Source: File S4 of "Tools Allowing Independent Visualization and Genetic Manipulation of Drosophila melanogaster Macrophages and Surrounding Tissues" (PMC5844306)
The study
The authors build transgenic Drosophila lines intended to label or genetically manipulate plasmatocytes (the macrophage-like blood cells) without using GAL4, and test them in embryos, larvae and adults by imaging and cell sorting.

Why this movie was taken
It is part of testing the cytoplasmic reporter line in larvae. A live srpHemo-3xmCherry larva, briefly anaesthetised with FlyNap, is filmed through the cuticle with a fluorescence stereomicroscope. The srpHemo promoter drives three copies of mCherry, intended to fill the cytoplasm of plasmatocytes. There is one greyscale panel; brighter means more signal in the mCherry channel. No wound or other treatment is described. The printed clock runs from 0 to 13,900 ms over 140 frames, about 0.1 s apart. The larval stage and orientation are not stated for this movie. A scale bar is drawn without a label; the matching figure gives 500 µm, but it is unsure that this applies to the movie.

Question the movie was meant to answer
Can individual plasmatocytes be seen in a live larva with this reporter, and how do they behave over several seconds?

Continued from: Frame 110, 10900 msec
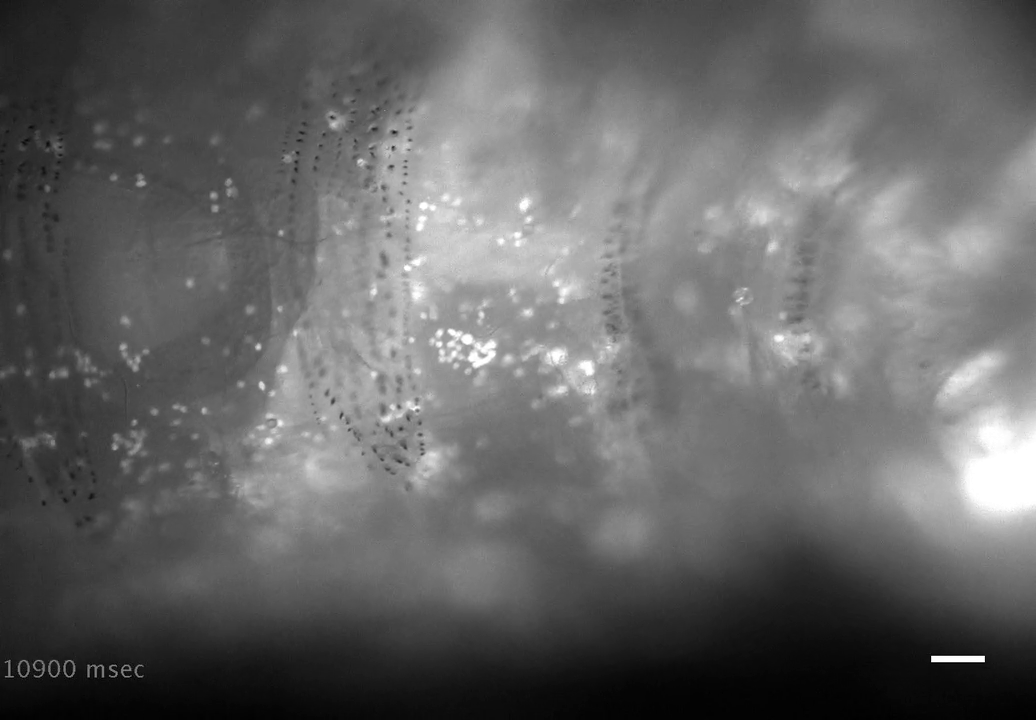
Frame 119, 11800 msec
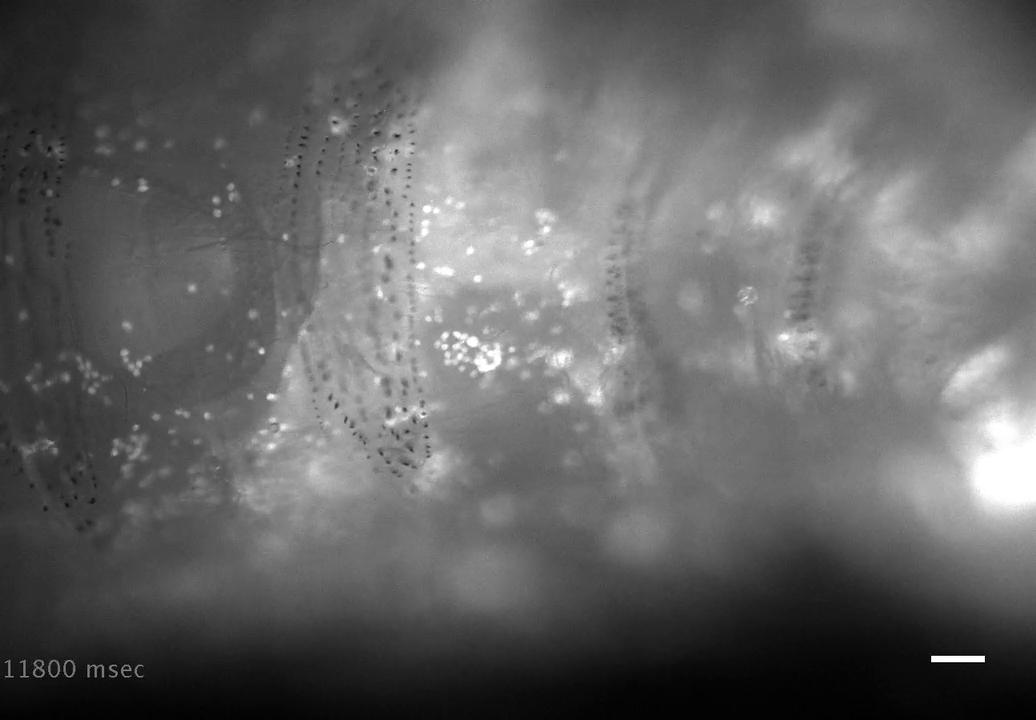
Hemolymph probably carries the last visible plasmatocyte out along the route beside the far denticle row. The cell-sized body that passed the bright cluster advances five to six more cell widths by 11,200 ms, while the wall is nearly still, then merges into the haze. No successor can be followed there to 11,800 ms, and the cluster stays in place. Cells thus seem to pass singly or in short groups; whether the flow itself slackens there cannot be told without a cell to mark it.

In the middle segment, two bright cells come away from the broad belt's edge after about 11,000 ms and follow continuous paths into the space above the dense patch, one of them heading on across the body. Others gather behind them at the belt. These are therefore cells carried in, not merely cells coming into focus, and they pass a dense patch that keeps its overall pattern.

Mostly after 11,600 ms, the wall and its attached cells shift about half a cell width along the body, by nearly the same amount from the broad belt to the far row, so the whole larva probably drifted rather than relaxed.

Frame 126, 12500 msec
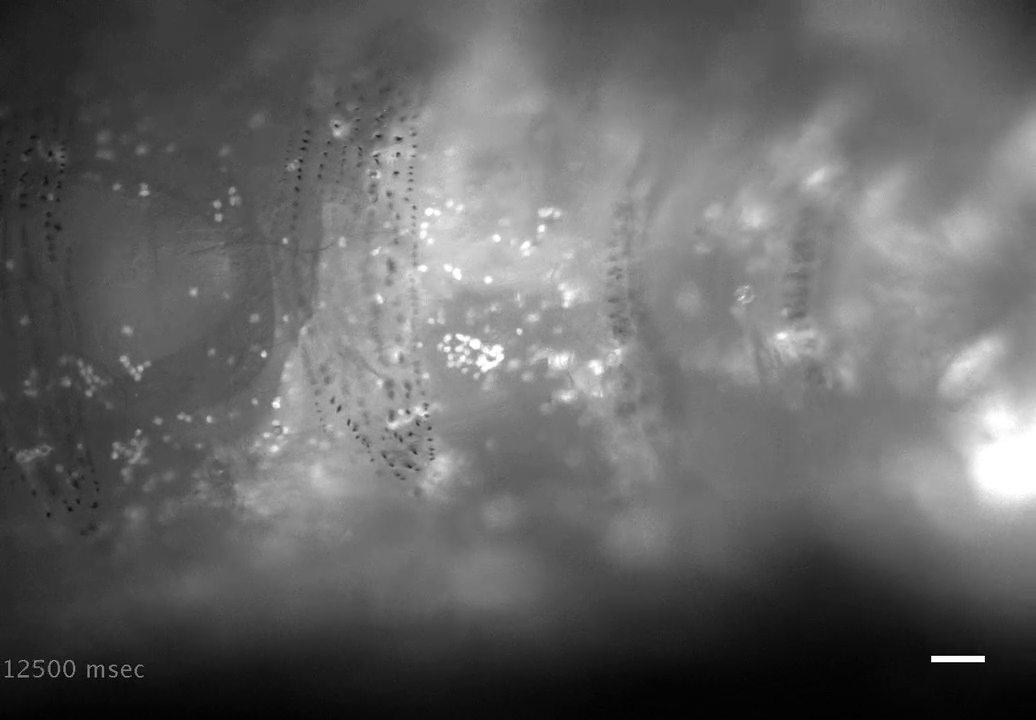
The larva's body wall appears to shorten weakly again. After about 12,100 ms the far denticle row, its ring-shaped mark and its bright cluster draw slightly toward the broad belt, which itself edges toward them; over the interval the two close by nearly a cell width. A slight sideways shift of the neighbouring segment's cells and denticles suggests some turning too, so tilt may contribute. The dense patch again keeps its pattern, as expected if its cells are attached.

As the wall moves, a bright spot sharpens at the far row's other end, away from the cluster, at about 12,400 ms and then stays put. With no path leading to it, it may be a cell or tissue brought into focus rather than a newly arrived plasmatocyte.

No successor can be followed along the route past the cluster, extending the gap in visible traffic. In the middle segment, the two cells crossing above the dense patch slow and come nearly to rest by about 12,300 ms, and others bunch into a short chain beside the belt. Hemolymph flow has probably slackened in both segments, although a few loose cells still shift.

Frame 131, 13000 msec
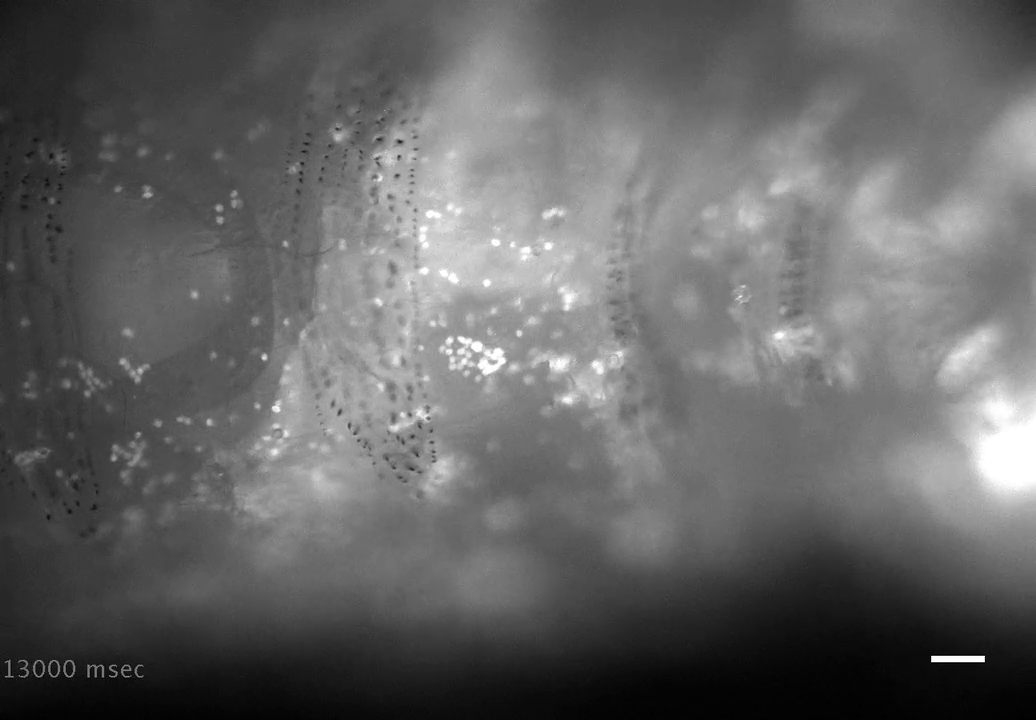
The larva's body wall keeps shortening weakly. The broad belt, with its dense patch, and the far denticle row, with its ring-shaped mark and bright cluster, each creep toward the other while the row between them barely moves. This opposed motion cannot be simple whole-animal drift, so it favours a weak muscle contraction, although slight turning continues. The dense patch keeps its pattern through the strain.

At the far row's other end, the spot that sharpened earlier holds its place only until about 12,700 ms. It then blurs, and by 13,000 ms a bright, irregular body lies several cell widths nearer the broad belt, much farther than the wall moved. It may be one plasmatocyte in hemolymph, but its changing shape suits deeper tissue sliding or passing through focus equally well.

Above the dense patch, most loose cells are now almost at rest, some of them in a short line. One beside the stationary group slips about a cell width toward the dense patch, against the earlier stream, so flow here is weak and may be starting to turn. The route past the cluster still shows no traceable cell.

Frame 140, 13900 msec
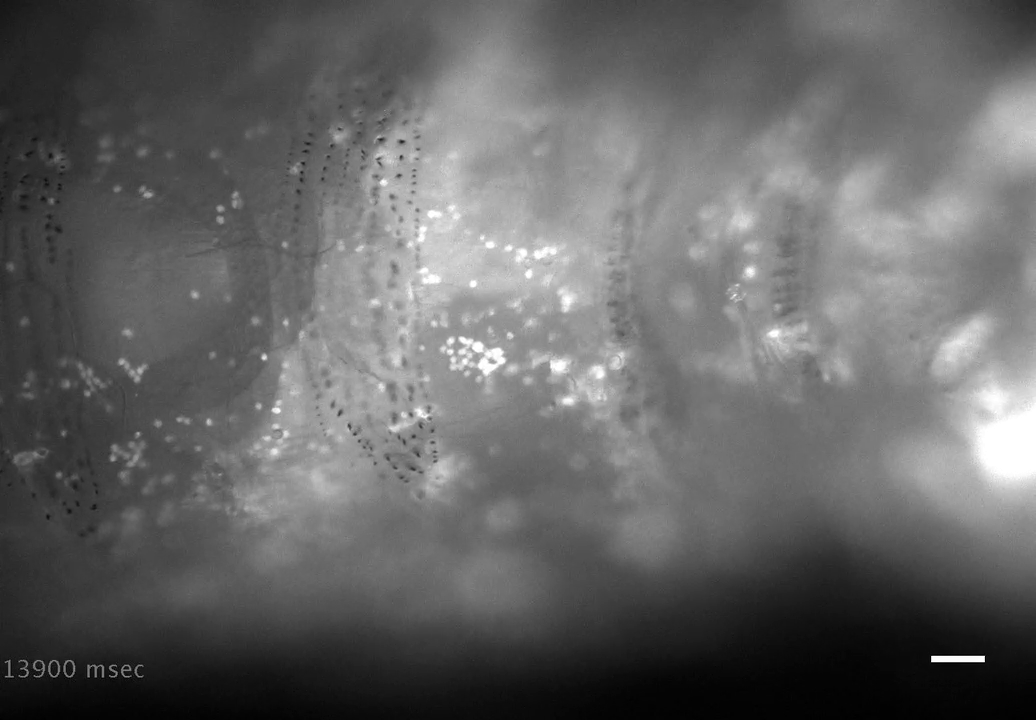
Hemolymph is probably carrying plasmatocytes backward in two segments at once. Beside the far denticle row, the bright, irregular body follows a continuous path past a blurred, nearly stationary body, then resolves into one compact, cell-sized spot by 13,600 ms. It ends close to the ring-shaped mark, still heading toward the bright cluster, after about eight or nine cell widths in 0.9 s at a nearly constant pace. That makes a cell likelier than the sliding tissue I allowed.

In the middle segment, the loose clump that had been carried across the body comes back about four cell widths toward the dense patch, and another loose cell moves back toward the patch and the broad belt. Both reverse the earlier stream after the near-standstill, so the flow itself has probably turned, rather than two opposed currents happening to lie side by side.

The far row and broad belt close by about half a cell width more, so weak contraction continues and might push fluid back, but its motion is far smaller than the cells'. The dense patch keeps its pattern. The reporter thus resolves individual plasmatocytes and separates probably attached cells from mobile ones, although adhesion itself is untested.

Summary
Plasmatocytes in this larva behave as two populations sharing one fluid-filled cavity. Probably sessile cells, in a dense patch beside the broad denticle belt and scattered in the neighbouring segment, keep their spacing from 0 to 13,900 ms and move with the cuticle. Other cells stream past them, too fast for crawling, and are probably carried by hemolymph. In the middle segment most travel across the body and away from the broad belt until about 12,000 ms; about four move as one joined chain between 5200 and 9900 ms. Along the far denticle row most travel the same way, away from the bright cluster, with an opposite drift between about 3700 and 6300 ms. Flow slackens around 7000–7800 and 12,300 ms, and after about 13,000 ms cells in both segments move backward.

The body wall shortens weakly around 3200–3700 ms, lengthens by 6800 ms, is nearly still around 8600 ms, and shortens again at 9900–10,900 and after 12,100 ms. Weak muscle contraction fits, with some tilt. Because the stream keeps its heading before, during and after the first contraction, and runs while the wall is still, visible contraction is not its only driver. No heartbeat was seen, so the pump is unidentified.

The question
The movie answers it partly. Individual plasmatocytes can be seen: separate bright cells are resolved through the cuticle from 0 ms, and more crisply at 3700 and 13,900 ms. Crowded or deep cells merge into haze and cannot be counted. Over 14 seconds many cells hold position, shown by the dense patch at 3700, 8600, 11,800 and 13,900 ms, while a minority travel, most clearly at 4000–5000, 9900–11,200 and 13,000–13,900 ms, at up to about 18 cell widths per second. Attachment and hemolymph transport are inferred from motion, and cell identity from the promoter and size. The movie cannot show crawling, lasting exchange between pools or exact speed, because it is short and its scale is uncertain.

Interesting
First, flow turns round in two segments at nearly the same time, near 13,000 ms, after a near-standstill. The reversal is fairly secure; its cause is not. In Drosophila both the heart and body-wall muscles move hemolymph, and periodic retrograde flow has been seen in dissected larvae (PMC11925464), so a change in pumping or the slow body shortening could be responsible. Injected beads filmed alongside the heart and body-wall muscles would separate these.

Second, some mobile cells move as groups. The chain of about four cells turns and bends without breaking for over four seconds, which suggests adhesion between cells, with moderate confidence. Near 10,200–10,400 ms a fast cell met a slower one beside the far row and stalled, but overlap at different depths could look the same. High-speed confocal tracking would tell, and larvae lacking Eater, a receptor needed for sessile attachment (PMC4359741), would show whether chains and stalls become rarer.

Third, the dense patch kept its pattern beside cells that moved constantly. Anchorage or a sheltered pocket could explain this; the stability is clear, the cause only probable. Photoconverting the patch and gently displacing hemolymph would test retention, and co-labelling peripheral neurons would test for a neural niche.

